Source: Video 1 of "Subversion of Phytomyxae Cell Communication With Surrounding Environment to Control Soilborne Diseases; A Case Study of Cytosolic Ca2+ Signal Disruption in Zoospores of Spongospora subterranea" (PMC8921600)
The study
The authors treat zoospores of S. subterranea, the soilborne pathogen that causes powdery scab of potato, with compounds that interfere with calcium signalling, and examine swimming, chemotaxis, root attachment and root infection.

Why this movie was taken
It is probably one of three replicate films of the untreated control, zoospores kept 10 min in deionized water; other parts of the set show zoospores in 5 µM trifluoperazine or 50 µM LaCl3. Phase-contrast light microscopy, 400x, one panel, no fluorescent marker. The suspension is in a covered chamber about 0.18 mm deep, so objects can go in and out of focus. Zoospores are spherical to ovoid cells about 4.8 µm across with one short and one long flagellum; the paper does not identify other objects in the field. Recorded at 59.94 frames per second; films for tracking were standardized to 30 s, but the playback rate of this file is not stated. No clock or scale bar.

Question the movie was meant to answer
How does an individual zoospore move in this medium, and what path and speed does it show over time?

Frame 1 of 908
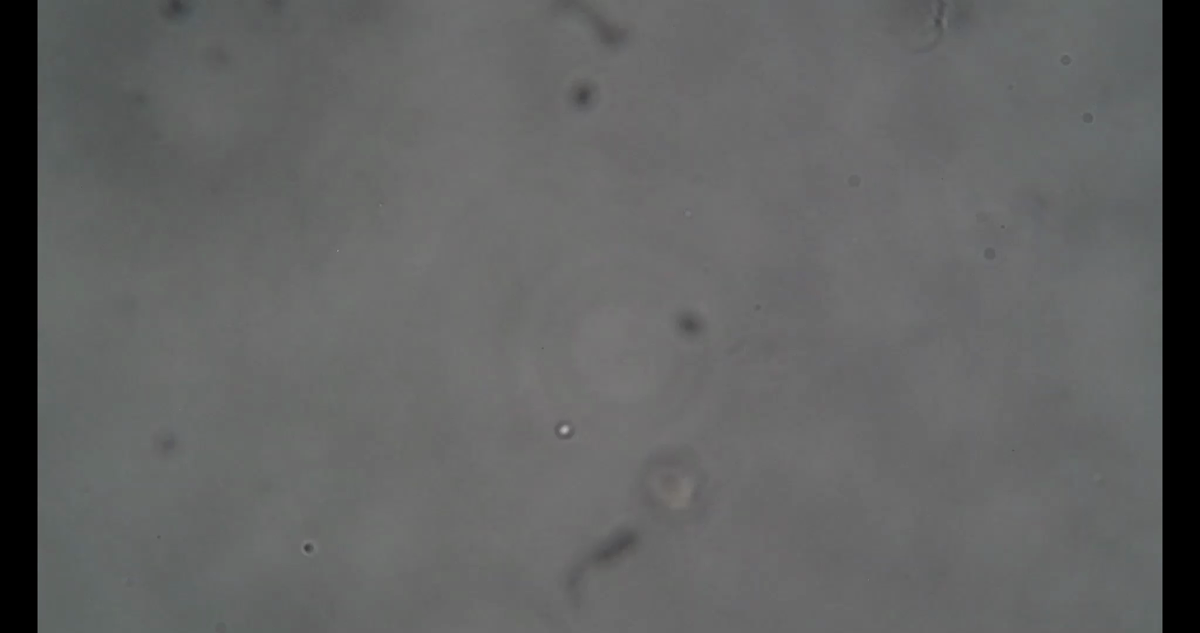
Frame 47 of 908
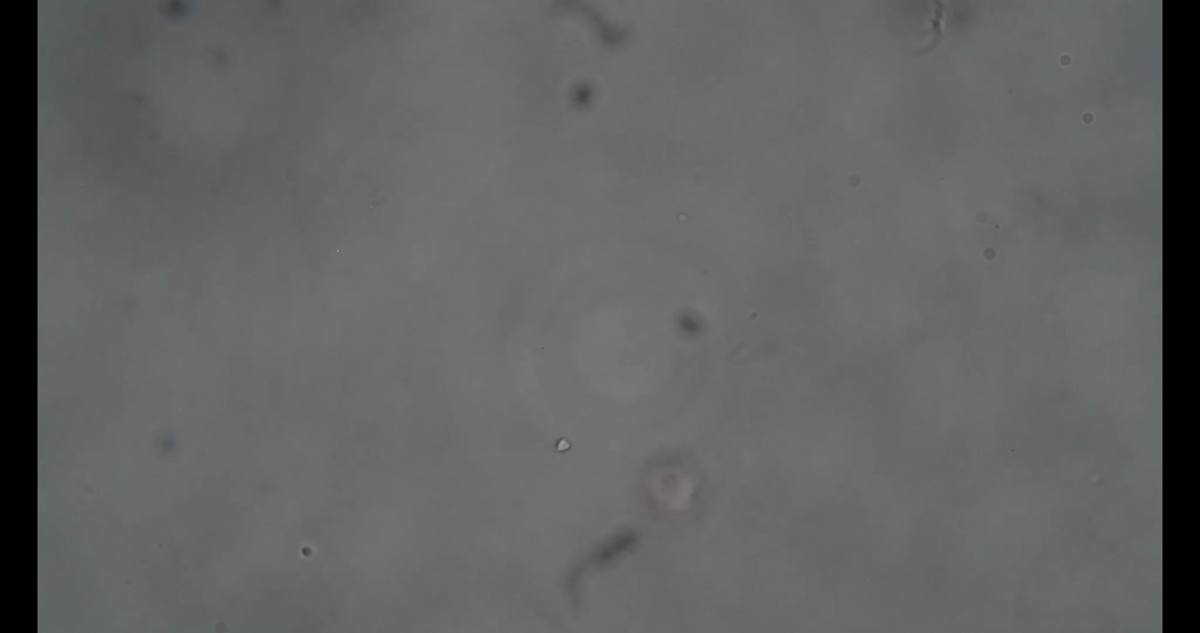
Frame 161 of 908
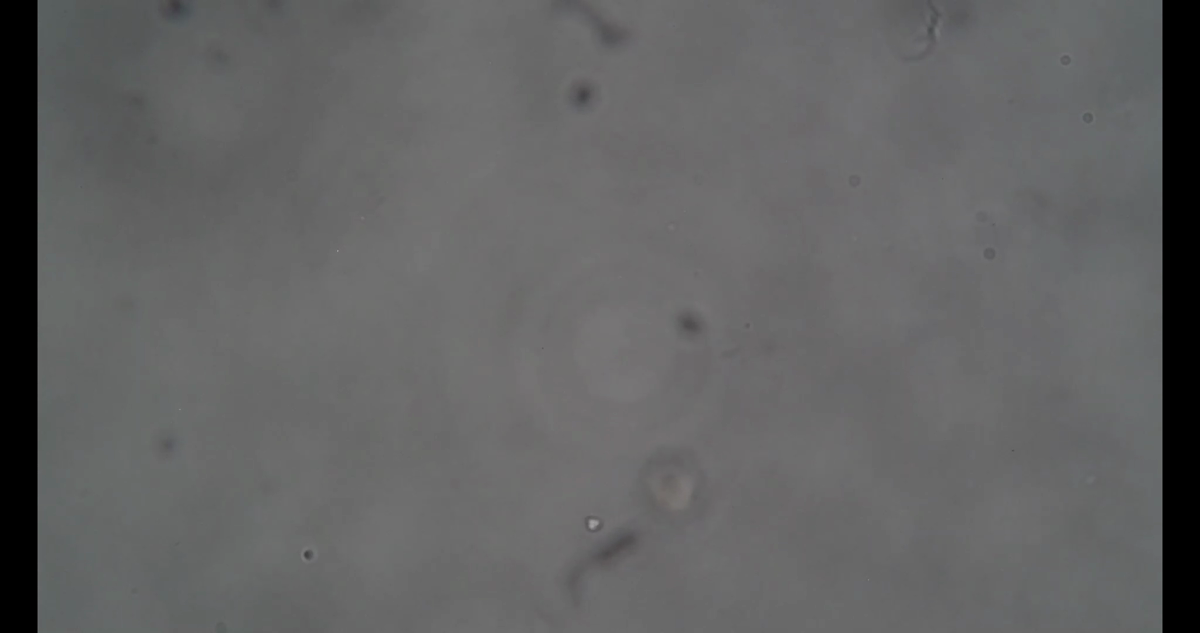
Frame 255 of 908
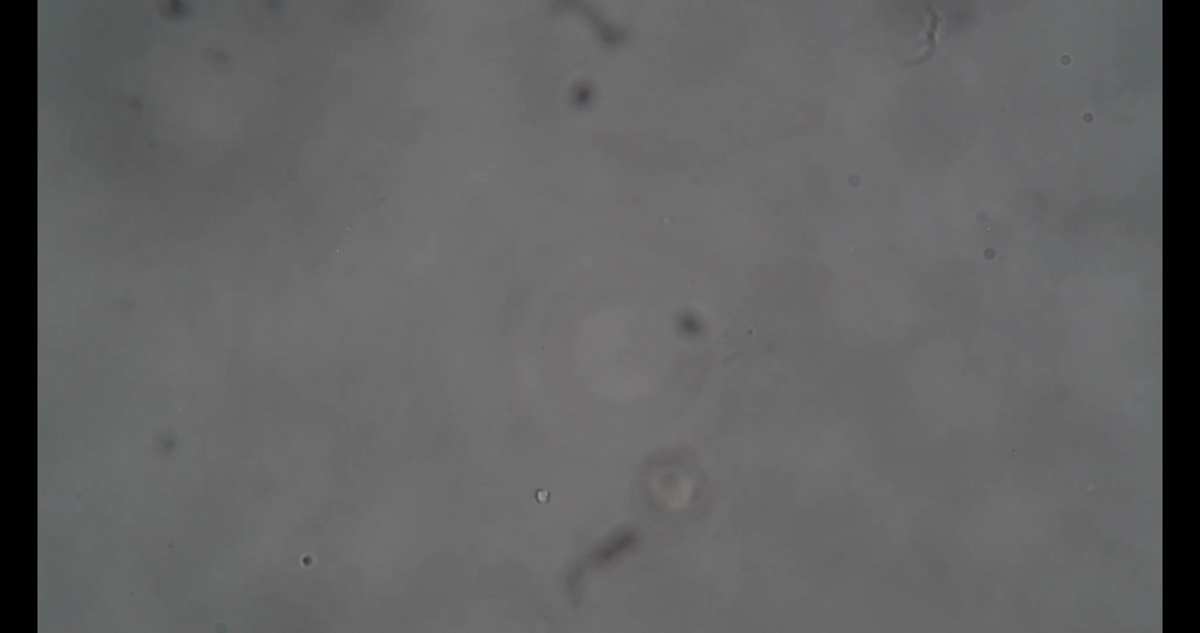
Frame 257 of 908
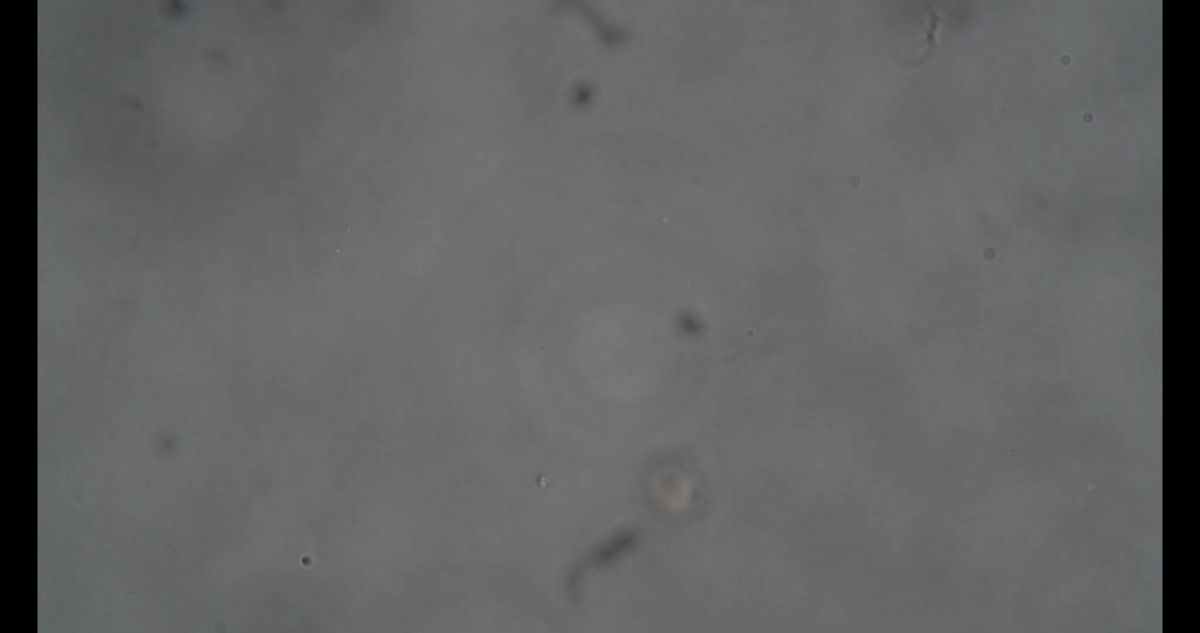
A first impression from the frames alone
About 21 same-handed turns with no reversal or straight run, in medium with almost no external calcium. Seen in frames: the cell circles clockwise throughout, at 39-47 frames per turn on a ring about 5.5-6.5 cell diameters across, and explores little water. Established: in sea urchin sperm an asymmetric beat gives circles, and raised calcium generally increases beat asymmetry in several sperm systems. Inference: if this is the deionized-water control, strong turning persists without an obvious external calcium supply. The asymmetry could be built into the unequal flagella, maintained by internal stores, or inverted relative to sperm so that low calcium favours turning. Surface drag remains an alternative, but once-per-turn contrast change suggests a tilted orbit, not one pinned to glass.

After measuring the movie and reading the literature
Zoospore circles steadily, probably on a tilted ring
One presumed untreated powdery scab zoospore swims 21 unbroken turns on a probably tilted loop; the source paper already plots this looping in water and in moderate doses of a calcium chelator.

Three things could not be settled: loop tilt was tested in only one of three circling cells; height above glass, flagella and calcium were not measured; refocusing during filming was not excluded.

The first reader saw one zoospore turn about 21 times in one direction, with no reversal or straight run. Tracking confirms this for that cell. It turns 20.97 times clockwise on screen, every smoothed step has the same sign, and no 30-frame stretch turns less than 196 degrees. Most turns take 40-46 frames on a path about 91 px wide, five to six cell diameters. Nearly identical frame pairs (32 of 453) and slow drift do not explain it.

One detail is wrong: the elongated body lies at the same pixels in Video_2, so it is dirt in the optics.

The two other presumed controls also loop, making three of three cells. Video_3 turns 21.25 times counter-clockwise at a similar period; Video_2 turns about 14 times clockwise at a longer mean period, with poor tracking in places. On-screen hand is therefore mixed, and a flat loop reverses hand when seen from its other side. No repeated wide orbit appeared in three presumed treated films, although one faint curved track in Video_4 was not followed.

The suspected tilt is probable in this cell. Contrast changes along the short axis of the elliptical path within 30 degrees in 15 of 20 turns. Loop size also stays the same when contrast inverts. Against it, five turns mismatch by 31-45 degrees, tilt size does not track contrast range, and neighbouring turns are not independent. Circling influenced by glass remains possible.

The calcium reading goes beyond the movie. The deionized water had held tuber-lesion material for months, its calcium is unknown, and there is no added-calcium film. The paper's own comparison is more useful: zoospores in 100 or 500 uM EGTA keep looping like controls, less densely at 500 uM, and at 1,000 uM they are slower and more spiral. Looping thus persists under chelation, in agreement with part of the reader's inference. Whether unequal flagella, internal stores or an inverted calcium response sustain it is untested; the authors' calcium imaging failed.

The behaviour is in the source paper: Figure 4A plots stacked rings, and the caption calls the motion typical. Its '3D' vertical axis is frame number, so the drawn helix does not show depth. What remains is period, probable tilt in one cell, and mixed hand in three. The finding is real and ordinary.

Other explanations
1) Surface-drag circling near glass: about 15%. For: clockwise in 2 and counter-clockwise in 1 of 3 cells, as two surfaces would allow. Against: probable tilt in the 1 cell tested. Height unmeasured. 2) Low external calcium causes or favours turning: about 10% as a contributor, untested by these movies. The deionized water had held dried tuber-lesion material for 3 months, so its calcium is unknown, and no added-calcium film exists. In the paper's figure 100 and 500 uM EGTA keep the looping, with less dense loops at 500 uM. 3) Damaged or atypical cell: about 5%; 3 of 3 presumed controls loop. 4) Tracking, duplicate-frame or flow artefact: below 2%; a passive particle drifts about 50 px in 900 frames, smoothly, and the turns are visible by eye. 5) Trapping by the elongated body: excluded, it is optical dirt.

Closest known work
Nearest, opened: PMC8921600 (source): same films, same looping, and looping in EGTA; hand, period and tilt are not in the passages read. PMC9068220 (opened, passages): Phytophthora parasitica zoospores swim helices of pitch 130 um and radius 4 um, attributed to chiral body shape and off-axis flagella; same idea, far more stretched, different lineage. PMC11554144 (opened, passages): Phytophthora run-and-tumble swimming; cites work where calcium modulators gave perpetual circular or straight swimming; the present cell shows no runs or tumbles. PMC8249298 (opened, passages): asymmetric beats give circles in sperm, sea urchin sperm swim helices far from surfaces, and a rotation seen from the other side reverses sense. PMC4438609 (abstract only): bacteria circle near surfaces, hand and curvature depending on the surface. Merz 1992 and Donaldson and Deacon 1993 are known only as cited in the source. Left as new: the period, the probable tilt in one cell and mixed on-screen hand in three cells, all small additions.

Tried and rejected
Trapping by the elongated body: rejected, optical dirt. The first Video_2 track jumped to a resting particle; the retrack with that particle masked still shows small heading reversals, worst at about frames 500-700, so its count and 64-frame mean period are approximate. The first Video_7 track followed the halo of a near-stationary object and was discarded. The patch in Video_4 at (1020,500) is still debris. Net turn counts in a check are jitter over 1-21 px and not circling. Tilt against contrast range: no correlation. Not run: the tilt test on Video_2 and Video_3, and a refocusing check on passive particles. No absolute speed is claimed because scale and playback rate are not given.

